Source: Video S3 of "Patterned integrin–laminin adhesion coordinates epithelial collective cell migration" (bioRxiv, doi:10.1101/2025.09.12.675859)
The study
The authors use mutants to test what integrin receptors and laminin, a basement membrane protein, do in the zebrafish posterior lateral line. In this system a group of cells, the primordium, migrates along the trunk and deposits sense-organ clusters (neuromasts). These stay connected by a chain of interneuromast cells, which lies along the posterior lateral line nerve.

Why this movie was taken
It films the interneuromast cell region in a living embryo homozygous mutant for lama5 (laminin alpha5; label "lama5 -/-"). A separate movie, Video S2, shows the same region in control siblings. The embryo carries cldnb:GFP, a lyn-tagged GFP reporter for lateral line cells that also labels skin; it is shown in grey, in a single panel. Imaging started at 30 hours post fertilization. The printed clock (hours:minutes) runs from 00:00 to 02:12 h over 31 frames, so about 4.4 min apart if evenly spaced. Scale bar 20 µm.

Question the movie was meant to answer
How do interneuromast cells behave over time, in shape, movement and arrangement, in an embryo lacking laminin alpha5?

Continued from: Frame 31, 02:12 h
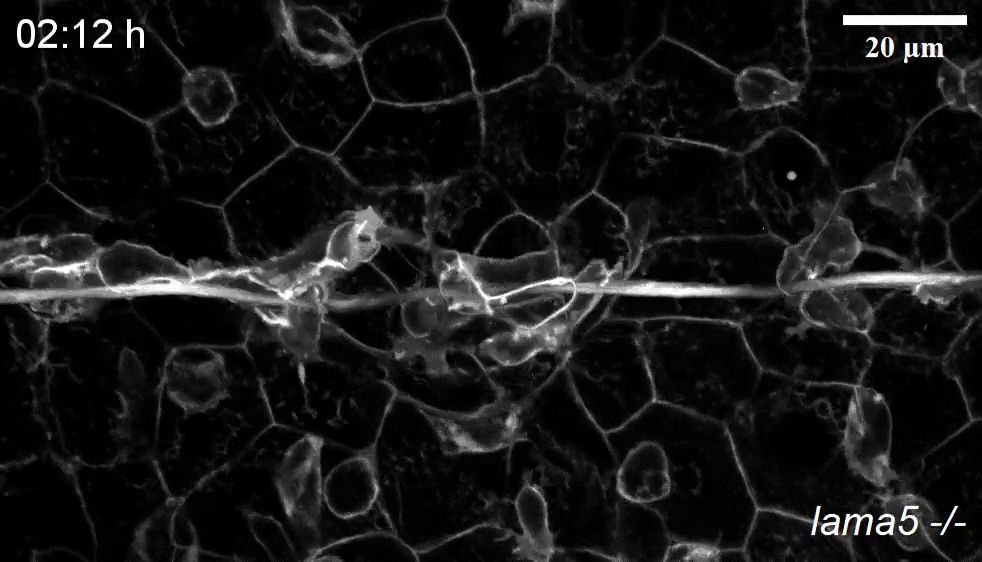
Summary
Interneuromast cells link neuromasts in a chain between skin and trunk tissue along the lateral line nerve, which this reporter also labels (PMC4214607). Laminin alpha5 contributes to the epidermal basement membrane, which cells can grip through integrins. In this mutant the chain is already irregular at 00:00, with clumps, cells beside the nerve and a roughly 20 µm stretch without an obvious cell body. A bridge arching off the nerve joins two clumps from 00:04, dims by 01:06, regrows as a cell process by 01:24, and keeps only dim links to the central clump from 01:59. Cells on both sides advance into the gap, narrowing it from about 15 µm at 00:26 to 7 µm at 00:53, but they never visibly touch. They then draw back, leaving about 15 µm bare at 01:24 and 25 µm at 02:12. The nerve bends and recovers twice, at 00:04-00:26 beside the far group and from 01:41 beside the left group as cells cross it and let go; the second recovery is incomplete. Cells protrude and hold neighbours throughout, but seldom keep what they gain along the nerve.

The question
In this lama5 mutant, interneuromast cells stay motile and adhesive but do not form a stable, aligned chain. Their shapes shift between rounded, blocky and spread within minutes. They extend sheets and processes, often away from the nerve, with little lasting advance. They cluster or straddle the nerve, and contacts weaken and re-form. In the sibling movie the cells also move, but stay elongated in a continuous cable without gaps. Its labelled band is mostly 5-10 µm wide, against 3-14 µm here, and changes less between frames. A second lama5 mutant movie also shows clumps. There a thin strand linking two groups fragments by about 00:53, leaving a lasting gap, so a chain can break after it is laid down. The abnormal arrangement therefore goes with loss of laminin alpha5. How it arises is only partly answered: disorder precedes the first frame, matrix and integrins are not visible, focus varies, and few embryos are shown. Weak matrix anchorage is a plausible explanation, not a demonstrated one.

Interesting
1. The nerve bends by 2-3 µm from 01:41 and mostly relaxes by 02:12 as a membrane contact crossing it breaks up; an earlier dip of about 2 µm lay beside another cell group. Interneuromast cells may pull on a loosely anchored nerve. In the second mutant a bowed nerve also shifts, by about 3 µm, as the strand beside it breaks up; in the sibling, cells cover the nerve too fully to compare. Confidence is high for the bending, low for the cause. Cut the crossing contact with a laser and watch for recoil, with trunk tissue labelled to detect its movement.

2. The bridge regrows off the nerve between 01:06 and 01:24, reaching neighbouring cells. Cell-cell adhesion may guide protrusions when matrix cues are weak. Confidence is moderate for regrowth, low for guidance. Label single cells mosaically, image cadherin and actin, and disrupt cadherin.

3. Small labelled cells among the skin cells also change shape: one below the gap goes from cup-shaped with a tail (01:06) to rounded (02:12). They could be ionocytes, immune cells or detached lateral line cells. Confidence is high for the shape change, low for identity. Use ionocyte, leukocyte and lateral line markers, and compare numbers and motility in siblings.

